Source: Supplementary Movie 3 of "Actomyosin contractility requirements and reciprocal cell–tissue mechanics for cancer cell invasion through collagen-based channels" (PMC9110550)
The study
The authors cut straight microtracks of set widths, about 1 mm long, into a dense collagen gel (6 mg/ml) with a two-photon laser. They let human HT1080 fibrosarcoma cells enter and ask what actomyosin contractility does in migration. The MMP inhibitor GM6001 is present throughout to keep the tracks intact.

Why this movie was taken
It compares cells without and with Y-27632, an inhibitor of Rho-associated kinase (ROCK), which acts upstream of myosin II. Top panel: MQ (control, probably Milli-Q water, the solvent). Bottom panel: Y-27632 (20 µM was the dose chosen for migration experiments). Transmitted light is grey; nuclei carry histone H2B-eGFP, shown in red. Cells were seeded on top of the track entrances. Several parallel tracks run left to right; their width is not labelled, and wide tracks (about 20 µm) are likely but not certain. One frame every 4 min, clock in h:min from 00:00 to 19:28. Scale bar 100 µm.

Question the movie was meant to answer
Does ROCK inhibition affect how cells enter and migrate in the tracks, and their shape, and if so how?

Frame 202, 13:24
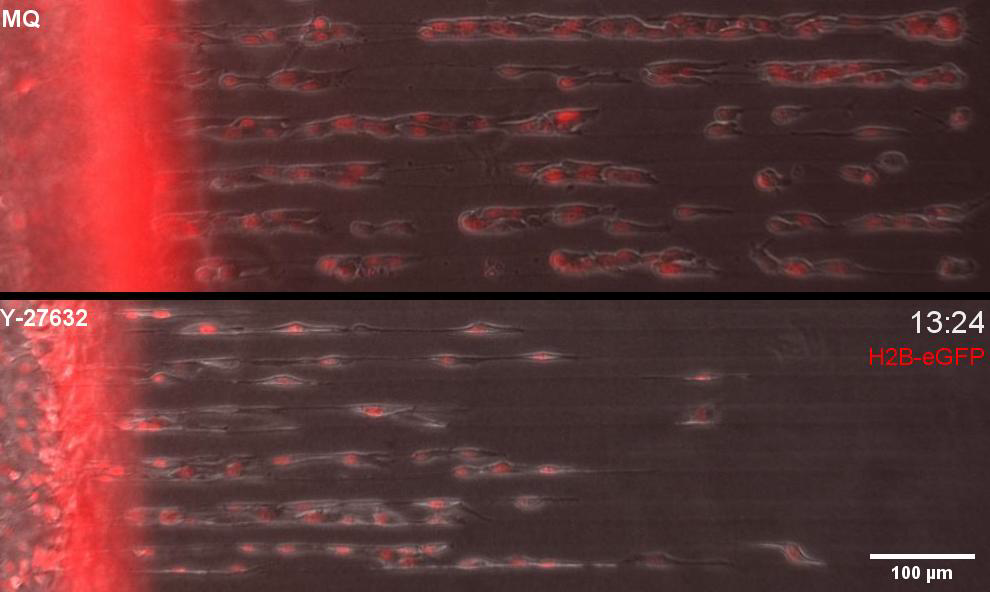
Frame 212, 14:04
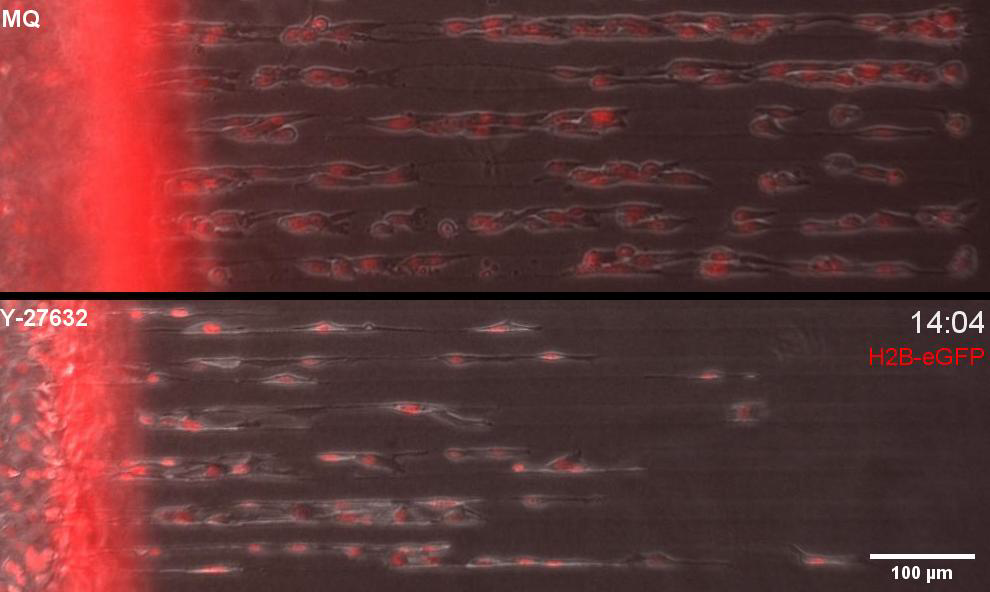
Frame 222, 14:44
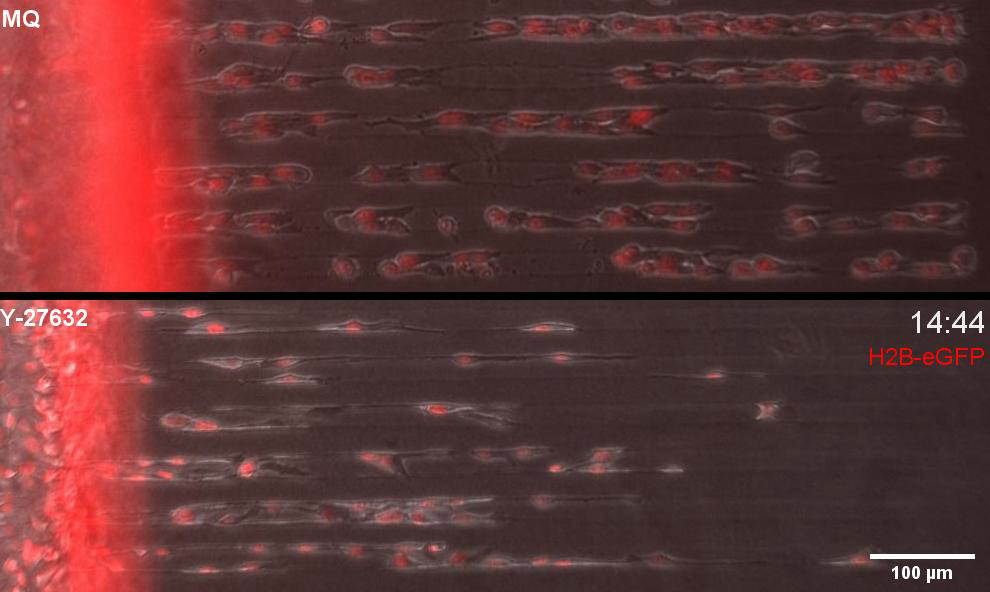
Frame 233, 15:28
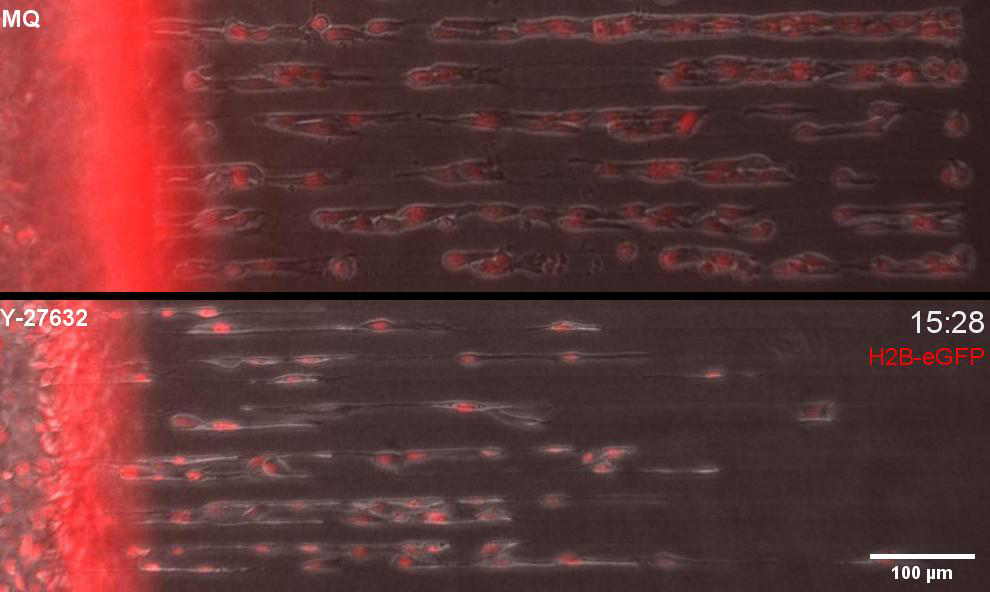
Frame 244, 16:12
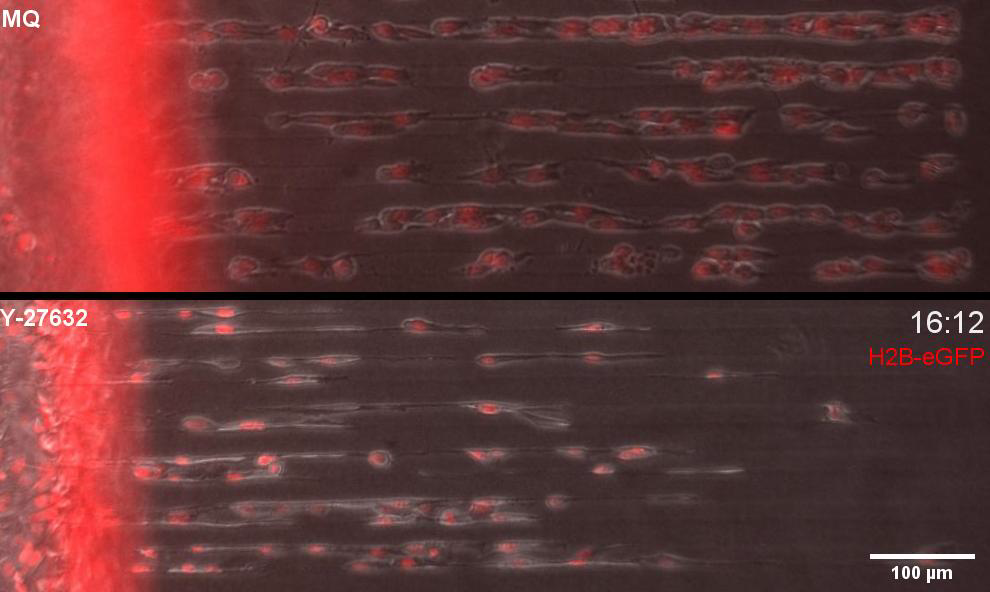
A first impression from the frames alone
Stationary rounded control cells carry thin processes into the collagen between tracks. Frames: a rounded control cell stays at almost the same place for about six hours while others pass, and a thin line runs from it obliquely into uncut collagen toward the next track, clearest around 17:12-19:12. A second such line appears later at another stationary cell. I see none in treated tracks. Inference: cells may probe or enter pores despite GM6001, pull on a collagen bundle, or sense a neighbouring track. The same force on the gel could hold the cell in place. A fibre or a cell at another depth is possible.

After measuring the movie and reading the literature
Parked tumour cells poke arms into uncut collagen
In the untreated half of one movie, three of five round cancer cells parked at channel walls pushed thin arms into the uncut gel, and two of these arms reached the neighbouring channel; none was seen in the drug-treated half, but that comparison is too weak to show a drug effect.

Whether these lines are membrane, whether the cells pull on collagen, and whether ROCK is needed cannot be tested in this transmitted-light movie. What can be seen is as follows.

Most control cells stream along the tracks, but I noted five round bodies that stay parked. Three carry a thin line into the gel and two do not. In the top track a round nucleated cell sits in a wall pocket from about frame 170 to the end, some eight hours, while others pass. A line from its base crosses about 20 um of uncut collagen to the next track by about frame 200-206. A second process points the opposite way, disappears at about frame 250, and is replaced at another position at 260-273. A cell in the fourth track is clearer: the gel is blank at frames 150-230, and once the cell is parked two legs form a V that shortens, forks and re-forms between 4-min frames. A third cell shows a brief line near the end.

A fibre present beforehand does not behave like the second cell's legs, so I read these as cell arms. The first cell's lower line is less certain, since it stays nearly fixed for hours and drifts with the gel. The paper's stained images support arms: Fig. 3A shows round nuclei at wide-track walls with an actin spike in collagen, and Fig. S1A round bodies with thin arms under GM6001. That the nucleus holds the body back is inferred.

Movie 4 control cells also send oblique arms into gel, at about four sites, mostly from leading ends. One arm remains with a non-nuclear fragment after its cell leaves. Against a simple reading, one oblique body there is attached to no visible cell.

I saw none in the two Y-27632 panels, but the main one holds about half the nucleus-hours (453 v 864) and my automatic count was contaminated. Track sensing cannot be separated from chance: arms also go where no track is in view.

The source paper names probing outside tracks in Fig. S1B, at collagen-cleavage signal, and displays static actin arms. I found no description of parking, arm turnover or track-to-track reach in the passages read. The finding is real, partly visible in the paper, and a new case of a known kind. Membrane label with collagen reflection, and matched cell numbers with and without Y-27632, would settle the rest.

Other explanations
1. Collagen bundle or crease pulled by the cell: about 10% as sole explanation, best case A's lower line. Against: B's legs reshape frame to frame on blank gel. A bundle running alongside an arm is not excluded.
2. Cell or debris in another plane: about 5%. For: unattached oblique body in Movie 4; a dark pair of lines at x~495, y~148 in MQ is there from frame 1. Against: A and B lines converge on the cell and are in focus with it.
3. Sensing of the neighbouring track: cannot tell. Two arms reach one, but A also sent arms upward where no track is in view, and at ~20 um spacing an arm of that length meets a track by chance.
4. ROCK needed for off-axis arms: cannot tell. None seen by eye under Y-27632, but one field per condition and about half the nucleus-hours (453 v 864). The automatic count (12 v 0) is contaminated by texture and cells in MQ and is not used.

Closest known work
Nearest and only paper opened: PMC9110550 (source). Same: HT1080, tracks, probing outside tracks (S1B), thin arms with GM6001 (S1A), static actin arms at wall cells (Fig. 3A). Left as new: the time course, i.e. hours of parking, minutes-scale turnover of arms, and two arms reaching the next track.
Abstracts only, not opened: PMC10605924 (cancer cells extend ~30-100 um protrusions through basement membrane into collagen), PMC8394122 (non-proteolytic actin microspikes probe matrix in breast acini), PMC4589685 (fibre alignment directs protrusions), PMC6627020 (HT1080 nucleus as obstacle in pores). PMC3691458 was tried and is not in the open collection.

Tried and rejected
Template tracking of cells A and B failed (correlations mostly below 0.6, jumping to other cells), so stationarity rests on image sheets. Automatic line counting picked up static texture, whole cells and debris in MQ; at the stricter threshold it gave 5 v 0, of which at least 2 of the 5 were texture or a cell, so it is not evidence for a drug effect. Whole-panel drift estimates were biased by moving cells. One straight bundle through cell A was considered from frames 244-250; at 262-274 the two lines form an angle and the upper one has moved. A search of papers found no report of these parked cells, but it covered titles and abstracts only.

